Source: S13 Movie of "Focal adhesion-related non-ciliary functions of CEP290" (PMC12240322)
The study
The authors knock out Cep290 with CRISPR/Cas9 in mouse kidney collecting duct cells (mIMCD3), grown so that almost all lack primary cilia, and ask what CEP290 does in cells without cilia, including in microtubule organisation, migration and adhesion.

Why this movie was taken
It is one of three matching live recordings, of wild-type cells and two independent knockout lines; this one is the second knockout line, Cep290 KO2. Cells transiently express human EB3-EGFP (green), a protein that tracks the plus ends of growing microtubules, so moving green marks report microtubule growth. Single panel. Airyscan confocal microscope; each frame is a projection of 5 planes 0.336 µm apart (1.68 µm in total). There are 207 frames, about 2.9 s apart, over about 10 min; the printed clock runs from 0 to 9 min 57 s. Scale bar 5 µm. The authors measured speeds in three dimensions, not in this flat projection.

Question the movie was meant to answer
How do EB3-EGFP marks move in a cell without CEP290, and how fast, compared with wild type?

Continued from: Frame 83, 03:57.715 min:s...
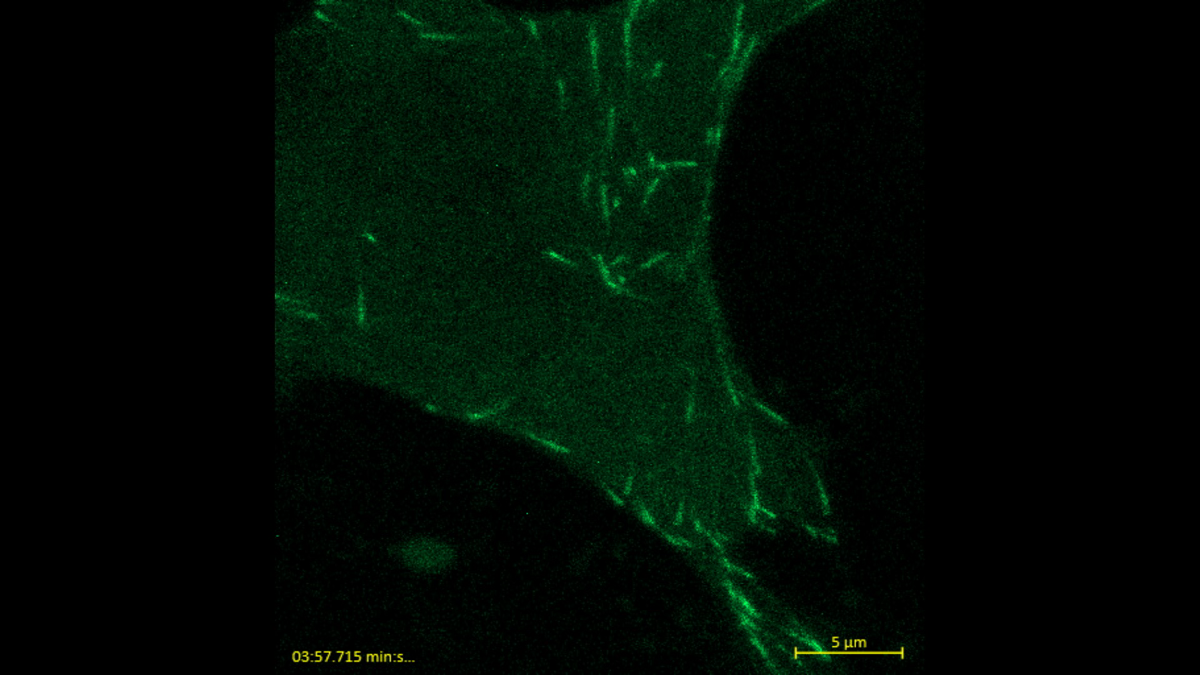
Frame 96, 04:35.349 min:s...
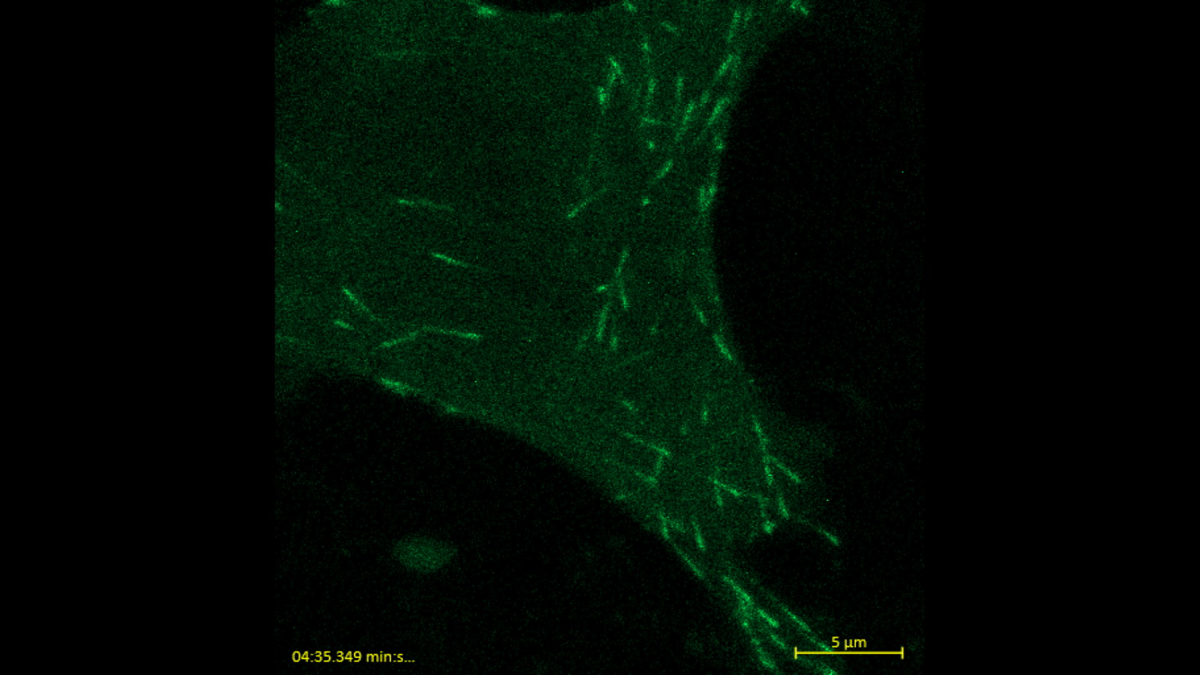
The second site is sending microtubule ends out in several directions from an anchor that barely moves, strengthening the case for a nucleating organelle. Around 4:15 it is a compact bright spot with a comet emerging sideways; by 4:24–4:30 lengthwise comets leave the same place toward the lower margin. This changing output is probably successive nucleation or rescue, with some ends leaving the imaged planes.

Two ends grow from there into the comet-poor interior, away from the concave margin, showing that one microtubule can change pace without touching the edge. The first covers about 4.3 µm in 17 s (0.25 µm/s), then its comet shortens with little advance until about 4:24, and lengthens again as growth resumes. That fits a pause with partial cap loss rather than catastrophe. The second advances at about 0.19 µm/s, then about 0.31 µm/s after 4:24. My speeds from short windows therefore mix differences between microtubules with fluctuations within each.

Comets at the lamella's outer corner stall around 4:09–4:15, while fresh ends refill its base by 4:35.

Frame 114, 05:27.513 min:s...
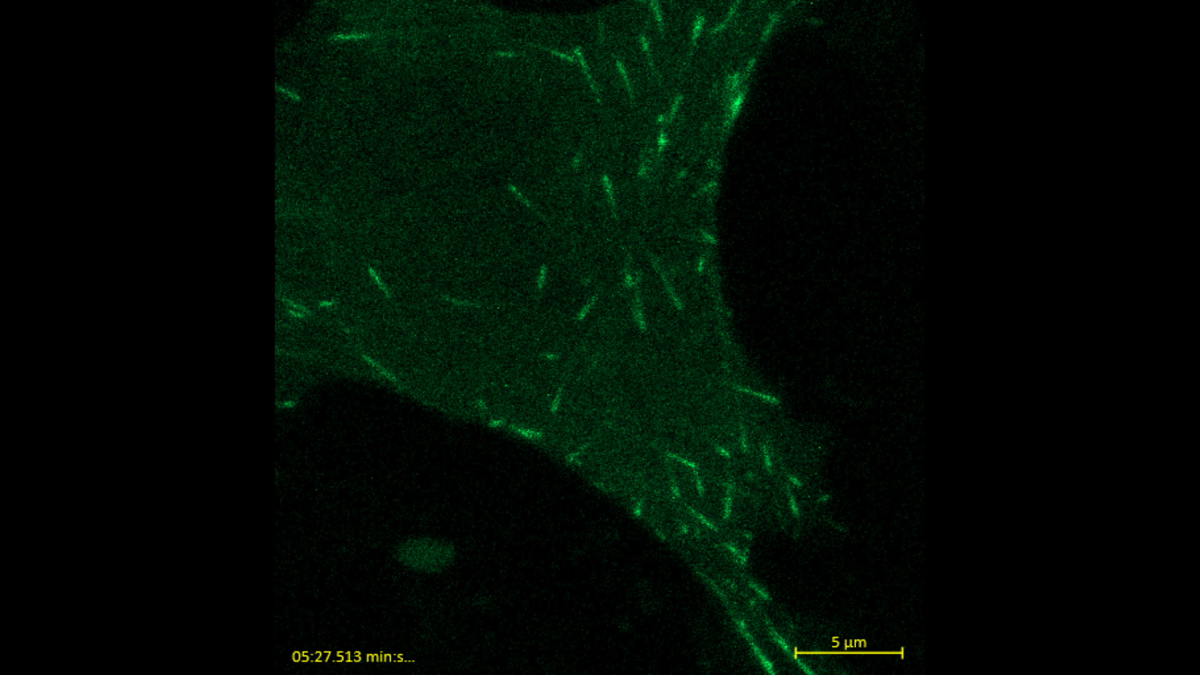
The second site now looks like the centre of a radial microtubule array in this knockout cell. It holds a compact bright spot around 4:52–5:01, and by 5:27 comets surround it with their brighter, leading ends pointing outward: toward the upper cell body, the broad interior, the concave margin and the lower margin. Their tails converge within about 1–2 µm, as expected of a centrosome or another compact nucleating organelle. Several comets in the upper cell body also lead away from this site, so the upper cluster may partly be ends passing through rather than the separate source I first proposed.

Not all ends leave at the same pace: what is probably one end growing into the interior from near the site covers about 3.4 µm in 26 s (0.13 µm/s), slow without any edge contact.

At the lamella, an end following the concave margin advances at about 0.2 µm/s, then stops near the lower rim by 5:10, dims by 5:18 and disappears, consistent with a stall and cap loss. The margin behind it is left comet-poor.

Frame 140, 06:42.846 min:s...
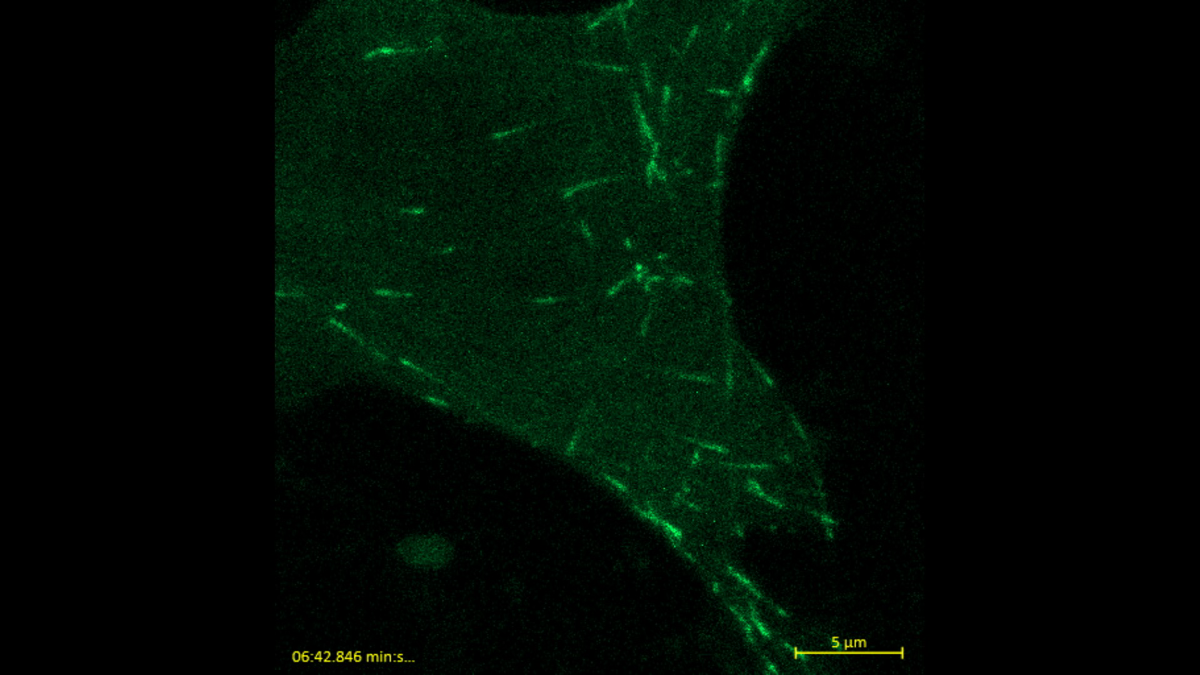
The second site remains a long-lived microtubule focus in this knockout cell: its bright centre shifts by only about 1 µm while its comets change, from one small spot at 5:39 to crossed comets at 5:53–6:05 and a rosette at 6:42. From about 6:20 the upper cluster has also become compact again, nearly 5 µm away, and the long comets there grow up and away from a nearly fixed base rather than into it. My description of it as mainly passing ends was therefore too dismissive: two foci send out ends. One may be the centrosome and the other a Golgi or bundle site, or both may be centrosomal; no marker tells.

Broad-interior comets mostly point away from this axis, consistent with outward growth. Along the lower margin, comets nearer the protrusions lead toward them and farther ones lead away, leaving a comet-poor gap between them.

In the lamella, comets gather at the upper base by 6:05, then align along the outer edge. The lamella's upper corner appears to draw in by 6:42, so the rim probably remodels while guiding these ends. Growth continues throughout; I see no general slowdown.

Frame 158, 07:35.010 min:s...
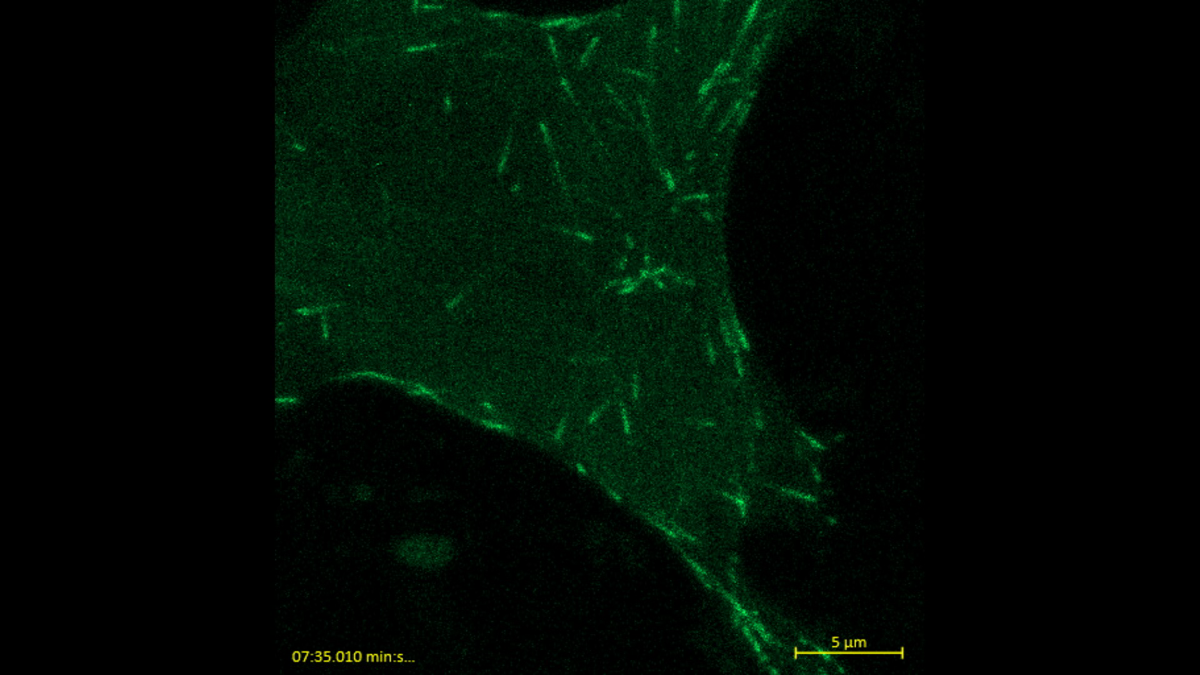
The second site is now the steadier of the knockout cell's two microtubule foci. It contracts to a compact bright spot around 7:00, then fills with crossed, diverging comets by 7:35, having moved only about 0.5 µm overall. The upper cluster keeps a nearly fixed base until about 7:10, sending ends up into the cell body and sideways, before it loosens into mainly lengthwise comets. That fits a second, less steady source better than chance convergence. The second site may be the centrosome, though that remains a guess.

From about 7:09, ends below this focus grow toward the lower margin. One covers roughly 5.4 µm in 26 s (0.21 µm/s), faster at first, with no edge contact to explain its slowing.

Another follows the concave margin at about 0.25 µm/s from 7:09 to 7:26, but continues straight through the lamella's base instead of turning along its rim. The middle of that rim stays within a few tenths of a micrometre, while from about 7:11 a sideways end grows into the upper corner and the corner shows as a narrow point, giving the edge a scalloped outline. The end may push into or stabilise a small protrusion held by adhesions; neither adhesions nor actin is labelled.

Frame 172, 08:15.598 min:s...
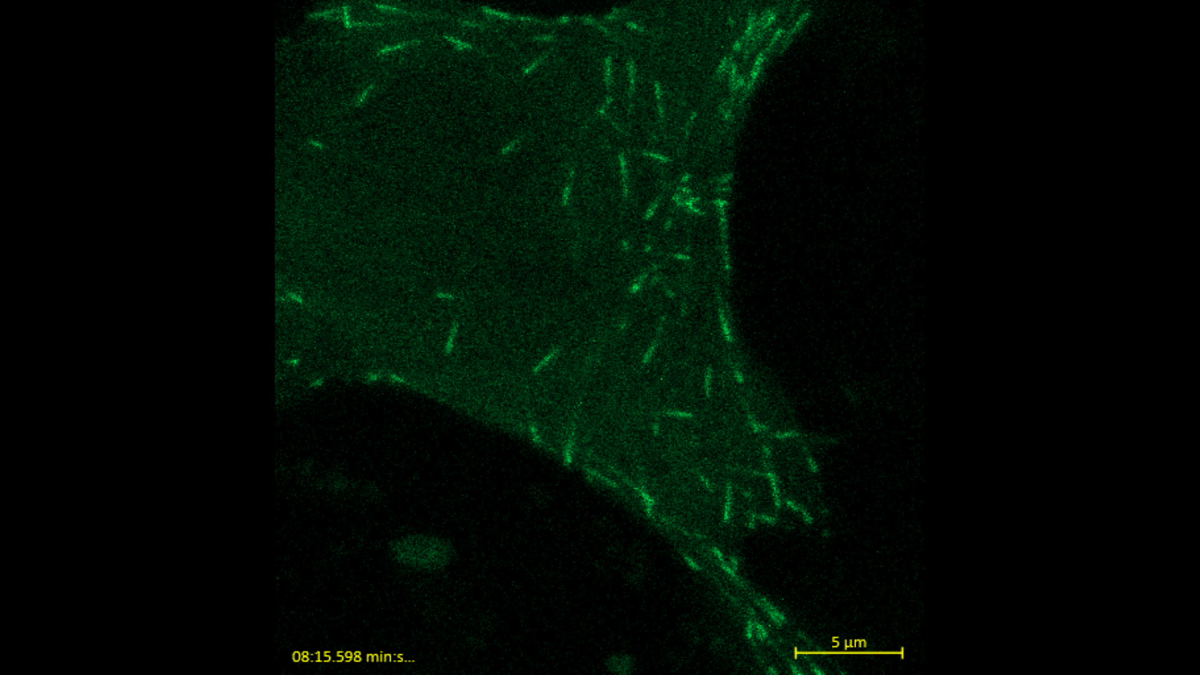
The knockout cell's microtubule output now looks shared between two foci again. The second site is compact with diverging comets until about 7:55, then loosens into a few scattered short ones. By 8:09 a tight group of short, variously angled comets appears about 4.5 µm away, near the former upper cluster and close to the concave margin. Its recurrence strengthens the case for a second organelle there, though ends tilting into the imaged planes remain possible.

One end whose path traces back near the second site grows about 7 µm to the lower margin (7:49–8:15, 0.27 µm/s), while a sideways one nearing the lamella's base manages only about 0.18 µm/s.

Around 7:55–8:01 comets from the second site's direction reach the concave margin; later ones lie along it, consistent with cortical deflection. New ends crowd the lamella, whose rim holds its position, so the cell still supplies microtubules to this edge.

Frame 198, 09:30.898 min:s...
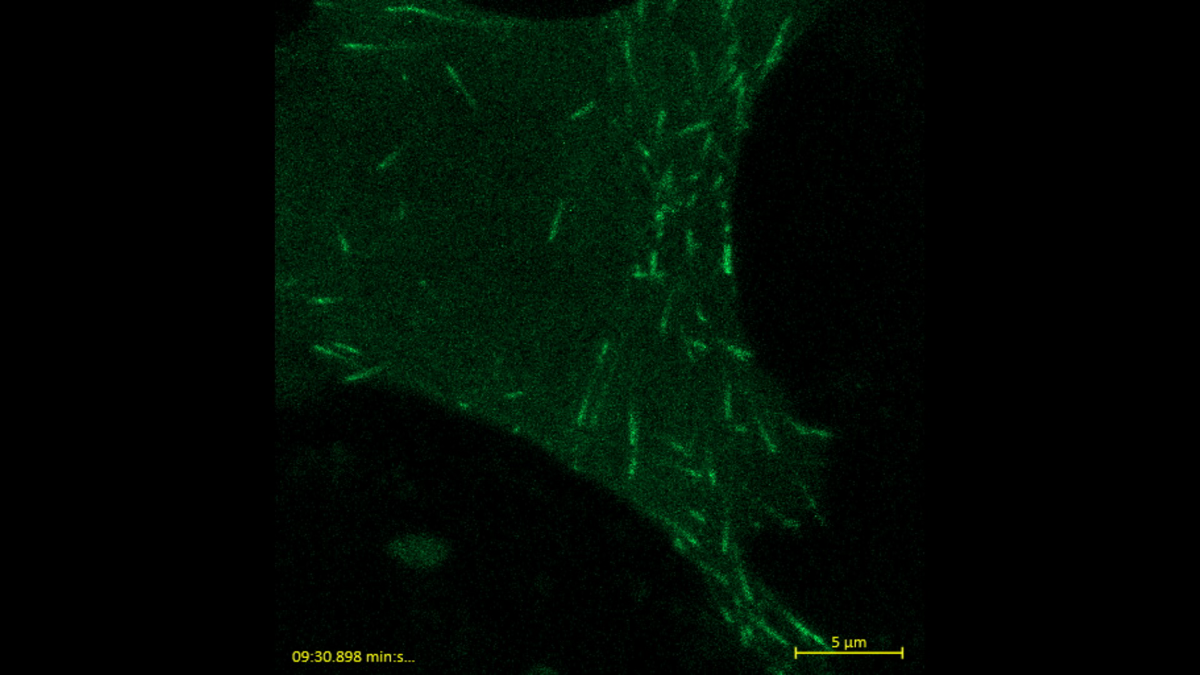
The knockout cell's microtubule output now spreads along an elongated zone that joins the two foci. Both foci are still crowded at 8:27, but by 8:41 their comets spread into a lengthwise band, and by 9:30 short, variously angled comets occupy about 6 µm along the concave margin. Crossed comets return near the second site at 9:04 and 9:30, and short ones cluster again nearer the upper focus from about 9:00, so both probably persist within the band. Dispersed Golgi-type nucleation between them would fit, as would repeated rescue along a bundle.

Growth toward the lower margin remains persistent: what is probably one end covers about 5.6 µm from 8:41 to 9:04 (0.24 µm/s), and a later one advances at roughly 0.21 µm/s. The middle of that margin is nonetheless comet-poor by 9:30, so arriving ends probably pause or lose their caps.

An end along the concave margin appears slower, about 0.15 µm/s, before the lamella, where successive comets reach the same upper corner.

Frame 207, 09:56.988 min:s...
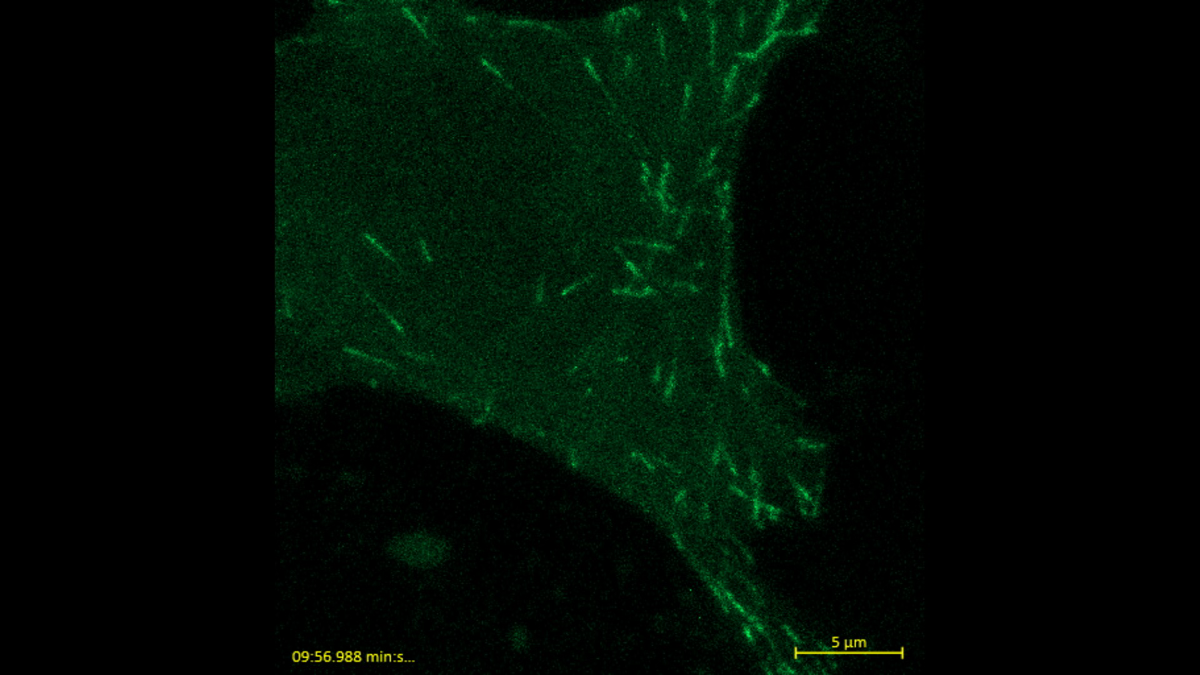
The second site again stands out as a compact microtubule source in this knockout cell, while short comets also cluster at the upper focus, now only about 3.5 µm away. By 9:45–9:51 comets diverge around the second site as a rosette. One end grows toward the broad interior at about 0.15 µm/s and another toward the protrusions at roughly 0.18 µm/s, leaving the centre more open by 9:57. That fits a burst of nucleation or rescue, perhaps at the centrosome.

Contact with the edge still limits growth. An end nearing the lower margin slows from about 0.2 to 0.1 µm/s or less, then fades. An end on the concave margin runs at about 0.23 µm/s, but on the lamella's upper edge one creeps at about 0.1 µm/s, while another stops near 9:48 and dims, consistent with cap loss.

Over ten minutes, microtubules grow without CEP290, mostly at 0.1–0.25 µm/s in projection and with no drift in pace. Whether that is altered needs many wild-type cells and 3D tracking.

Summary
Microtubules in this CEP290-lacking cell grow outward from two foci in the cell body to its edge, where contour and resistance decide their fate. EB3-EGFP marks only ends with a GTP-rich cap, so it shows growth and cap loss, not whole microtubules or shrinkage. The focus nearer the protrusions recurred throughout, with diverging comets from 3:17 to 3:57, a radial array by 5:27 and rosettes at 6:42 and 9:45–9:51, moving only 1–2 µm. Of the ends followed close to it, 35 left and 3 arrived. The upper focus, about 5 µm away, was active at the start, around 1:40, from about 6:20 to 7:10 and again from 8:06, also mostly sending ends away (25 against 5). Around 8:41–9:30 comets spread along a band joining the two.

Growth along the margins mostly diverged: toward the protrusions on the near stretch and away from them on the far stretch, with exceptions such as one end around 4:30–5:15. Interior ends often grew steadily for many seconds. At the edge, some turned along it, others stalled and dimmed (notch, 1:15–1:36; lamella rim, about 5:10–5:18). The lamella's upper corner extended and withdrew while its rim held position, and it still received new ends at 9:57. Growth showed no general decline.

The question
This movie answers partly: it shows how ends move without CEP290, but one cell cannot settle the comparison. Comets travelled in persistent, fairly straight paths. Across 380 straight tracks of at least 2 µm, pace in projection had a median of about 0.17 µm/s (middle 80% 0.11–0.24) and did not drift. Hand-followed examples, chosen because they were traceable, tend to be faster: 0.24 µm/s toward the lower margin (8:41–9:04), about 0.20 µm/s for two inward-growing ends before 2:36, and 0.33 then 0.11 µm/s in the lamella before 3:08. The same measure gives about 0.18 µm/s (0.11–0.28) in the matching wild-type cell and 0.15 (0.10–0.22) in the other knockout cell. The knockouts lean slightly slower, with fewer ends above 0.3 µm/s (1–2% against 5%), but this is one cell per line, in flat projection and partly different regions. CEP290 is therefore not required for sustained growth; a modest slowing is possible and needs many cells and 3D tracking.

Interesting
1. Two foci about 5 µm apart both emit ends. Interphase cells can have more than one source: in RPE1 cells the Golgi makes about as many microtubules as the centrosome [PMC4074188], and some 3T3 cells show two cytoplasmic growth foci [PMC6698575]. Outward growth: fairly sure; identity and any link to CEP290: unknown. Test with live centrin or pericentrin and Golgi markers, deeper stacks and nocodazole washout, in both genotypes.

2. Cell-edge contact has different outcomes: ends turn and keep growing, or stall and lose their comets. Local adhesions or cortical linkers may capture some ends. Outcomes: fairly sure; mechanism: a guess. Test by imaging EB3 with paxillin, actin and CLASP, scoring contacts, and perturbing adhesion.

3. The concave margin moves outward about 1–2 µm between 0:00 and 9:57, the second focus shifts about 1.5 µm the same way, and the lower margin stays nearly fixed. Edge-guided microtubules may support this slow shape change, or merely follow relaxing cortical tension. Shift: fairly sure; cause: unknown. Test with a membrane marker, kymographs, low-dose nocodazole and myosin inhibition.

